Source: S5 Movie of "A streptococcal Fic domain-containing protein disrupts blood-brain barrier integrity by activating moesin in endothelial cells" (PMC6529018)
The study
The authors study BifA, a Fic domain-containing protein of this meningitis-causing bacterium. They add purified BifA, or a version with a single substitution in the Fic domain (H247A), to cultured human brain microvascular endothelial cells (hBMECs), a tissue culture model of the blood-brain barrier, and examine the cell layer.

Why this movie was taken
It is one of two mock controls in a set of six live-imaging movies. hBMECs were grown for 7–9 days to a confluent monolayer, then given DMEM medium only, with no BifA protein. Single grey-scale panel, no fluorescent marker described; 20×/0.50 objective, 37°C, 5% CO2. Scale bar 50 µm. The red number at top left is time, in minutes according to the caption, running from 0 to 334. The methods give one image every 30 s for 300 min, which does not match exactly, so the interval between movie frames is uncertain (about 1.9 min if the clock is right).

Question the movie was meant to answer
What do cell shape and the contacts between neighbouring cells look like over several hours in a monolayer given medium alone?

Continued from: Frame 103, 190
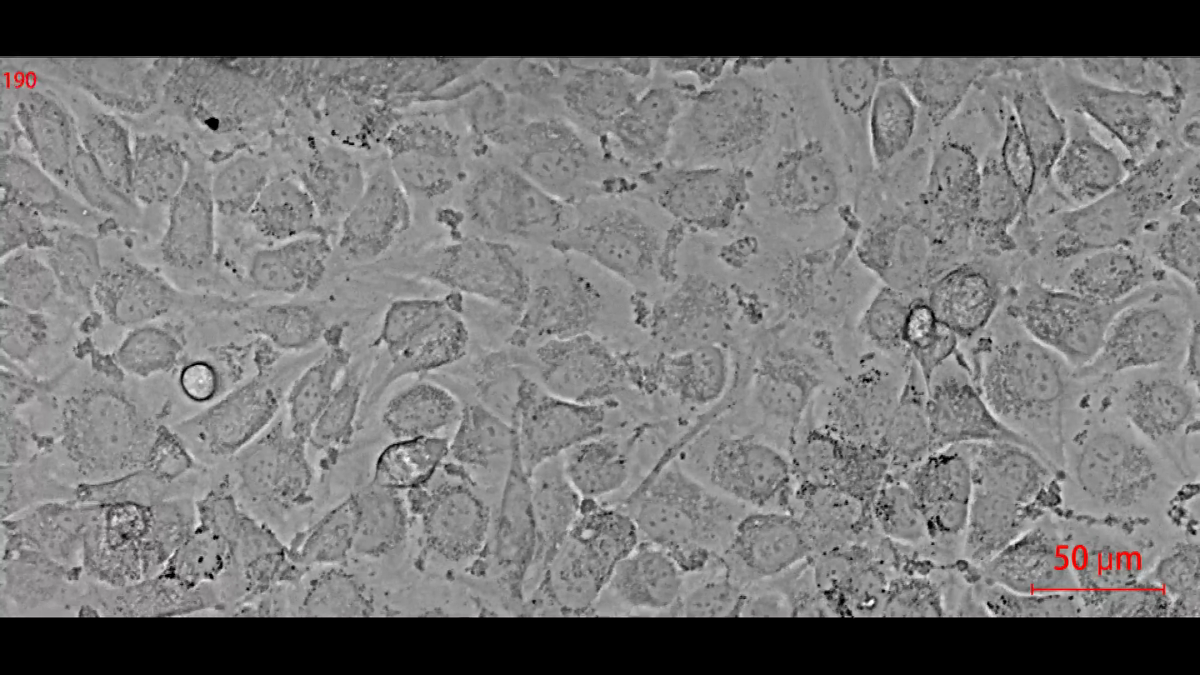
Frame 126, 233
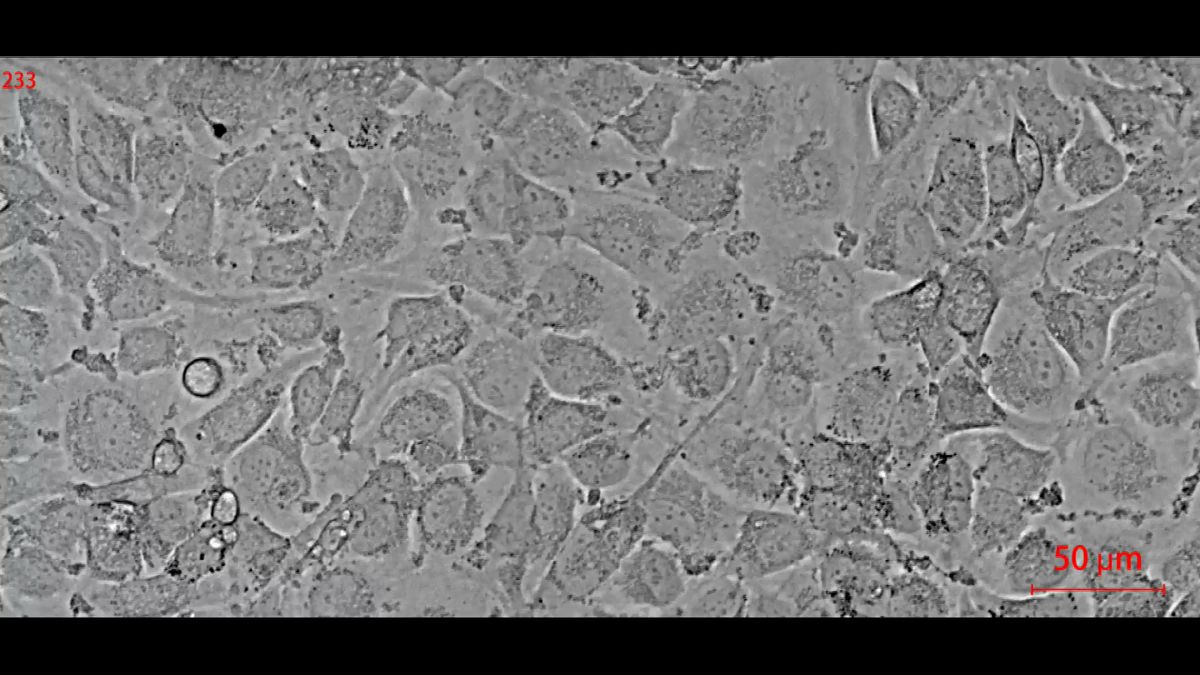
The sheet renews itself while staying joined: the former spindle cell below the mid-sheet pair divides, which settles my earlier choice between mitosis and early death. Rounded since about clock 177, it shows a band of aligned chromosomes across its middle around clock 200, two separating bands by clock 207, a furrow at clock 209 and two small round daughters by clock 213. They lose most of their refractility by clock 218 and blend into the sheet by clock 226, as cells re-adhere when cortical tension falls after cytokinesis.

To the right of the knot, cells converge on the two small dark bodies left behind earlier, now one clump by clock 213. The three-cornered cell, which had withdrawn its tail, becomes triangular again, its edges curving inward and its lower tip reaching the clump. Actomyosin is probably pulling on shared contacts a second time.

In the knot, the small middle cell dims and the round upper one gains a pointed lower end, suggesting renewed spreading. The small cell below the round one rounds up again by clock 213, now bright within a dark rim. Round, vesicle-like bodies appear among the lower-left cells after clock 226; blebs, vacuoles or settled debris are all possible. The cell left of the mid-sheet pair stays round and undivided, and no wide breach is evident.

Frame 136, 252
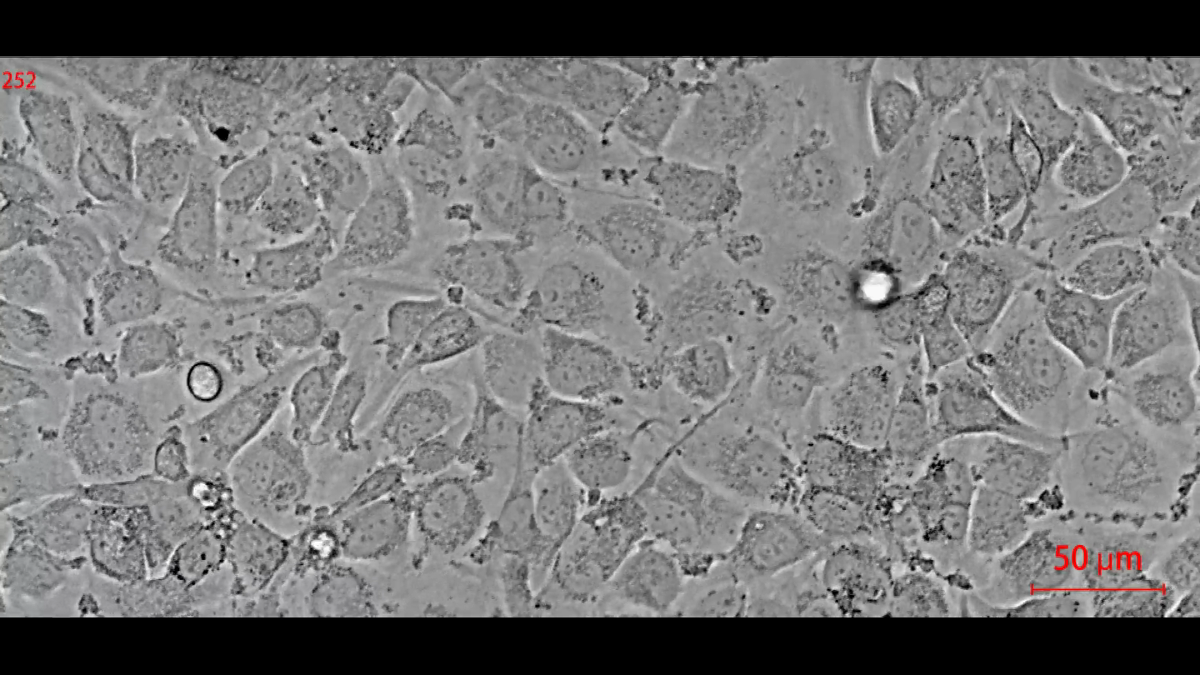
Part of the sheet now looks to be dying while the rest keeps pulling. The vesicle-like bodies among the lower-left cells draw into two rounded, bright masses by clock 237, then break into clusters of small refractile beads by clock 252. That favours blebbing and apoptotic fragmentation over the vacuoles or settled debris I listed before, although no death marker confirms it. Neighbouring cells remain close, with no wide breach. Beside one dying mass, the left daughter of the recent division narrows into a slender dark spindle by about clock 248, so it contracts again soon after spreading.

Right of the knot, tension becomes focused on separate points. The triangular cell keeps its lower tip at a small node, while the dark clump separates from it by about clock 247, so the clump again seems to be cargo rather than anchor. Below, a dark cell draws its right side into a taut process ending at another small body by clock 243, probably through actomyosin pulling on a retained adhesion.

The knot's small middle cell dims further, supporting respreading. The bright, defocused sphere beside it appears only at clock 252, so it is probably a floating cell or debris. The cell left of the mid-sheet pair stays round and undivided.

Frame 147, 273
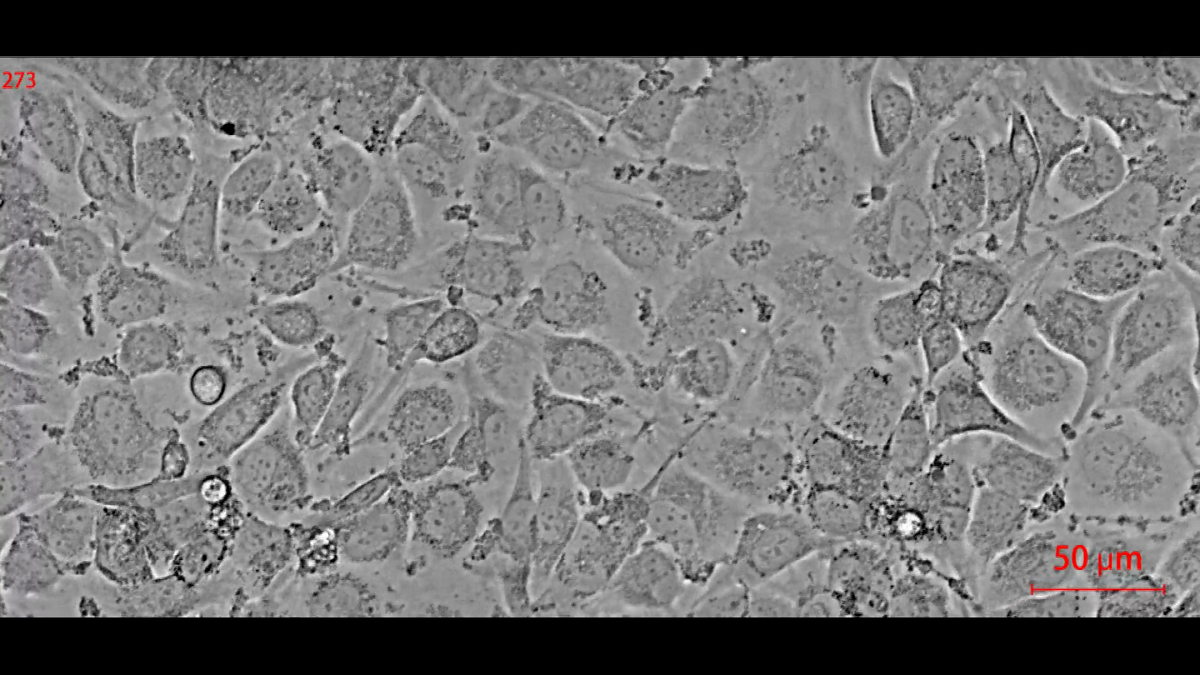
The triangular cell right of the knot now switches from holding its corner to pushing beyond it. Between clock 256 and 261 a broad, blunt process passes the old node, then creeps on to about 25 µm beyond it by clock 273. That shape and speed suggest actin-driven protrusion, perhaps along the large neighbour's edge, more than passive stretching. Its tip meets the dark clump, and both end beside the tip of the dark cell's taut process, creating a new meeting point, though a junction there cannot be confirmed.

Another cell is probably dying in the lower-right granular cluster: small refractile beads at clock 256 give way to one bright sphere by clock 260, as in the lower-left group, although settled debris remains possible. The defocused sphere is gone by clock 256, supporting a floating object.

The lower cell of the mid-sheet pair shortens into a dark oval, consistent with contraction or early mitotic rounding. The knot's small middle cell remains compact, weakening my respreading interpretation. The cell left of the mid-sheet pair stays round and undivided, and no wide breach is evident.

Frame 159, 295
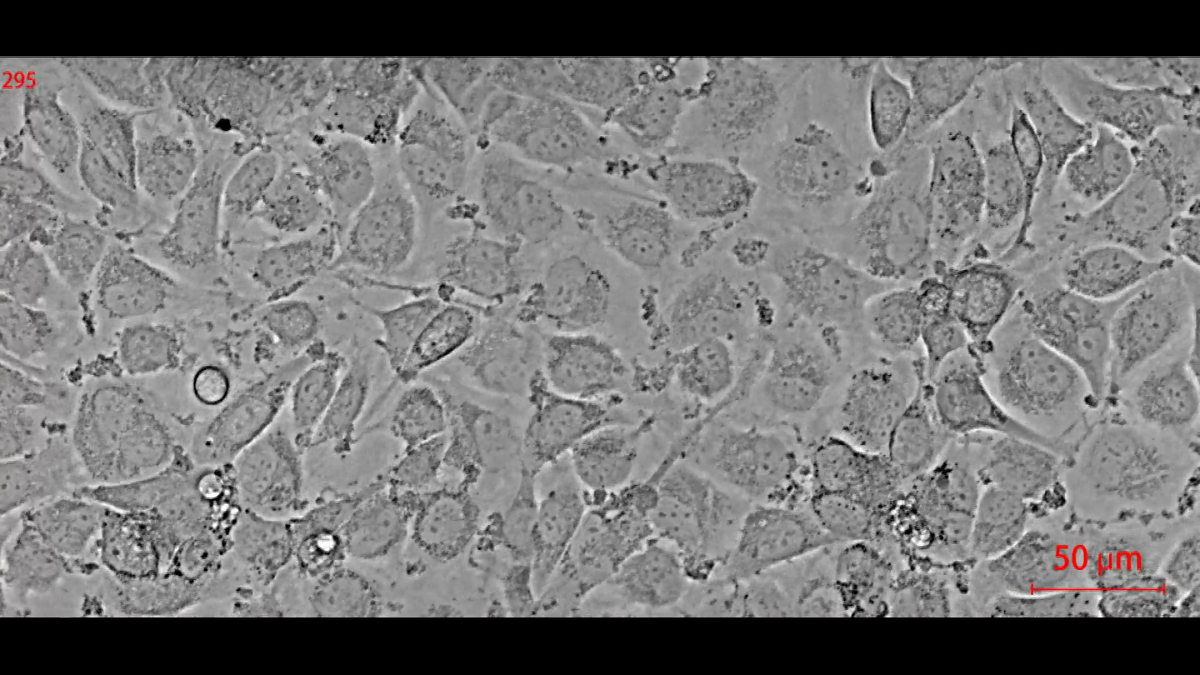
Several stretched cells release or flatten while the lower-left debris becomes more compact. Right of the knot, the triangular cell withdraws the process it had just pushed out. Its tip retreats about 15 µm, mostly after clock 280, carrying a dark body and parting from the dark cell's process. The new meeting point was therefore brief, probably because its adhesion was too weak to hold against actomyosin pull.

In the lower left, the slender dark cell, a daughter of the earlier division, broadens and pales beside a dying mass, which rounds up by clock 276 and then shows a bright core within a rim. Engulfment by a neighbour is possible, since endothelial cells elsewhere can ingest apoptotic cells (PMC5712531), but the mass may simply lie on top. The lower-right sphere breaks into beads by clock 284, supporting fragmentation.

Below the round cell left of the mid-sheet pair, the small cell that had rounded again shrinks from a bright-centred body about 10 µm wide to a narrow dark remnant by clock 280, while its large neighbour's edge spreads up to it. Shrinkage without respreading suggests death or extrusion, with the neighbour covering the space, more than flattening. The mid-sheet pair's lower cell lengthens instead of rounding, making mitotic entry less likely. No wide breach is evident.

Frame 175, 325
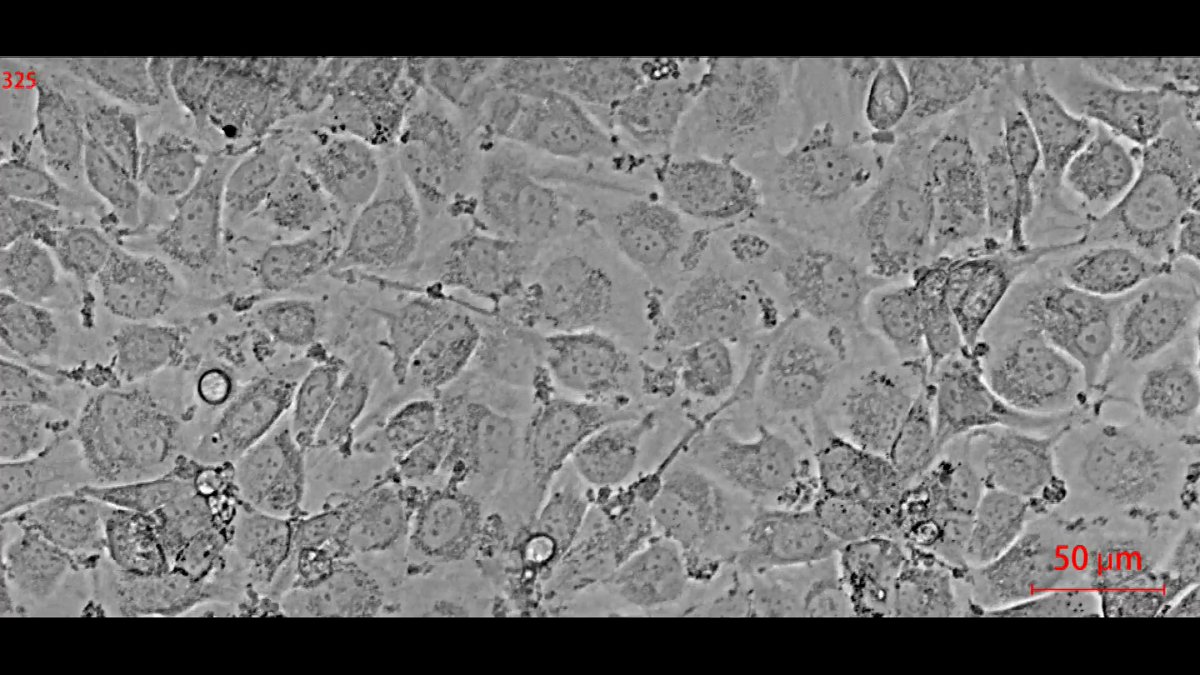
The knot regains a loaded contact that it had lost more than two hours ago. Its rounded upper cell becomes angular by about clock 304, with a straight right side tapering to the dark bodies below. By clocks 316–325 a straight edge again runs from its top to the foot of the narrow spindle's tail. New adhesion with renewed actomyosin pull would explain this; the cell's earlier rounding now looks like lost anchorage rather than mitosis, although a neighbour's thin edge may form part of the line.

Elsewhere tension falls. Just below, the dark cell's taut process shortens and pulls back, mostly after clock 310, while the mid-sheet pair spreads and pales by clock 316, further weakening my mitosis suggestion for its lower cell. Directly above that pair, by contrast, a thin process straightens into a strand some 50 µm long through a dark clump.

The lower-left dying mass loses its bright core by clock 316, consistent with collapse, detachment or uptake. Low in the sheet another cell dies in place: flat until about clock 317, it fills with bright vesicles by clock 321 and collapses into a refractile sphere with smaller blebs at clock 325, as in apoptosis. Despite continual pulling, release and probable death, no wide breach is evident in medium alone.

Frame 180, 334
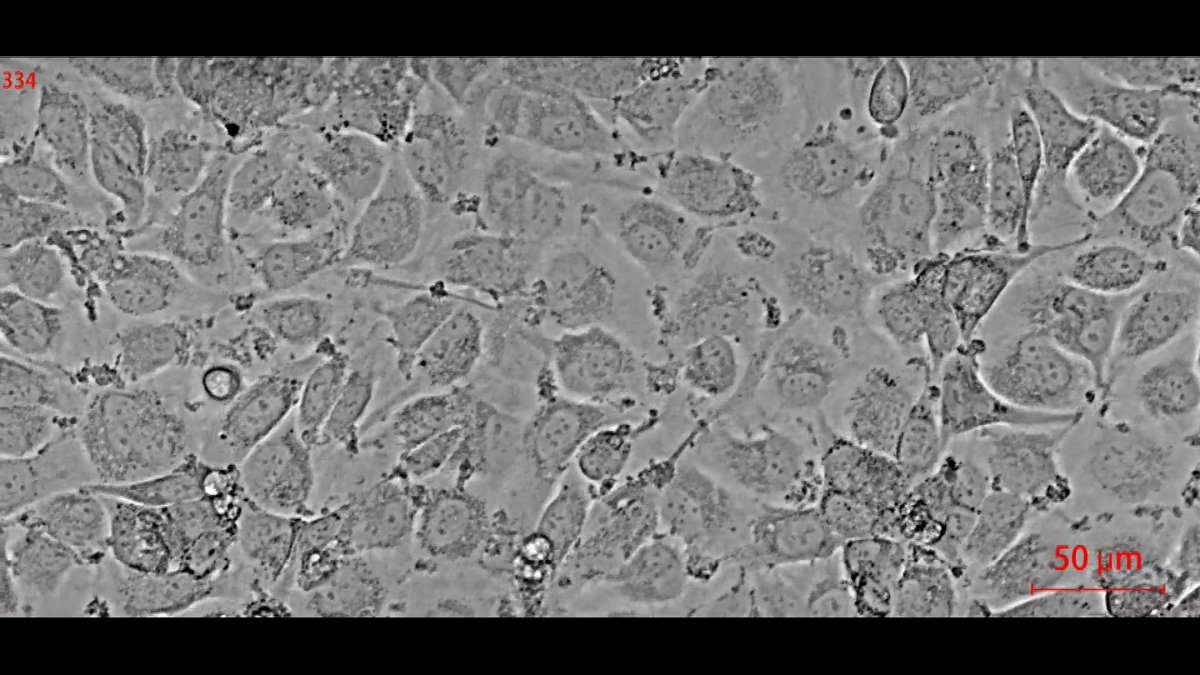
The sheet ends still cycling between pulling and spreading, with more cell fragmentation around it. Just below the knot, the dark cell reverses its recent withdrawal: it draws its right side back into a straight process nearly 20 µm longer, mostly after clock 331, suggesting renewed protrusion or actomyosin pull along a retained strand. The knot's upper cell spreads toward the narrow spindle's foot, so their straight edge persists, as a held contact would.

In the lower middle, a flat cell beside the long beaded process compacts into a small dark oval between clock 329 and 334, with a small vesicle at its edge. Contraction or mitotic entry could do this, but the speed and the vesicle resemble the start of the death seen minutes earlier in its neighbourhood.

The dying cell low in the sheet stays put and breaks into bright beads from clock 327. Near the left edge, a small cell that was intact at clock 330 becomes a cluster of vesicles by clock 332–334, so blebbing explains it better than settling debris. No wide breach is evident: medium alone permits continual reshaping and some probable death, but junction tightness remains unmeasured.

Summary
Brain endothelial cells form a continuous sheet by balancing adhesion to neighbours and substrate against actomyosin tension. Here they kept that continuity while individual cells repeatedly pulled, released and respread. Cells converged on a dark clump by clock 21. The neighbouring three-cornered cell stretched a tail by 50, withdrew it by 77, became triangular again by 213 and pushed out a brief process by 273. The mid-sheet pair narrowed, relaxed around 93–110, contracted again by 129–149 and was flatter at 325–334. The knot tightened, lost a straight contact by 190 and regained one by 304–325. Loss and renewal of adhesions under actomyosin pull probably explain these cycles.

Rounding had several outcomes. The cell refractile at clock 0 dulled and tapered by 35–60, so it partly flattened. One spindle cell rounded at 177, separated its chromosomes by 207, divided by 213 and respread by 226. Two lower-left cells fragmented into beads by 252, probably by apoptosis, followed by one in the lower right (254–284) and one low in the sheet (321–327).

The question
The movie answers the question partly. It is clear for shape: in medium alone, most cells remain polygonal to spindle-shaped with visible nuclei, as clocks 0, 149 and 334 show. Individual cells change considerably, yet the sheet does not collectively round or retract. Contacts also persist at this resolution: edges bend, straighten and exchange positions without an evident wide breach, even beside fragmenting cells. The largest featureless patch stays about 6–8 µm in radius without steady growth. In the companion BifA movie (S1), a bare patch opens between cells pointing toward it and reaches up to about 13 µm. The second mock movie (S6) also shows rounded cells, bead clusters and no comparable opening at the four times compared. However, very thin cytoplasm resembles bare substrate, so small gaps could be missed, and junction proteins and permeability were not measured. Any effect of BifA must exceed this active baseline.

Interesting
1. Single cells reverse their contraction within one to two hours, clearest in the three-cornered cell (clocks 50, 93, 233) and the mid-sheet pair (77, 110, 149, 334). This could reflect pulses of RhoA activity or adhesion turnover. I am confident of the shape reversal, not its cause. A RhoA biosensor with labelled VE-cadherin, plus mild ROCK inhibition, would test it.

2. The cell left of the mid-sheet pair is flat at clock 0, nearly circular by 110, loses its visible nucleoli by about 125, and stays refractile, about 12 µm across and undivided from 149 to 334. The dividing spindle cell needed only about 35 minutes from rounding to two daughters. Mitotic arrest, loose attachment or death could explain the difference. The persistence is fairly certain, the state unknown. Labelled histone, a viability dye and gentle washing would separate these options.

3. Probable dying cells fragment without an obvious hole around them (lower-left group, 231–334; the cell low in the sheet, which goes from flat to a blebbing sphere between 317 and 325). Neighbours may spread beneath or ingest remnants, preserving the barrier. Fragmentation is likely; sealing and uptake are guesses. Annexin V or caspase reporters, membrane-labelled neighbours imaged in three dimensions and local tracer leakage would test them.

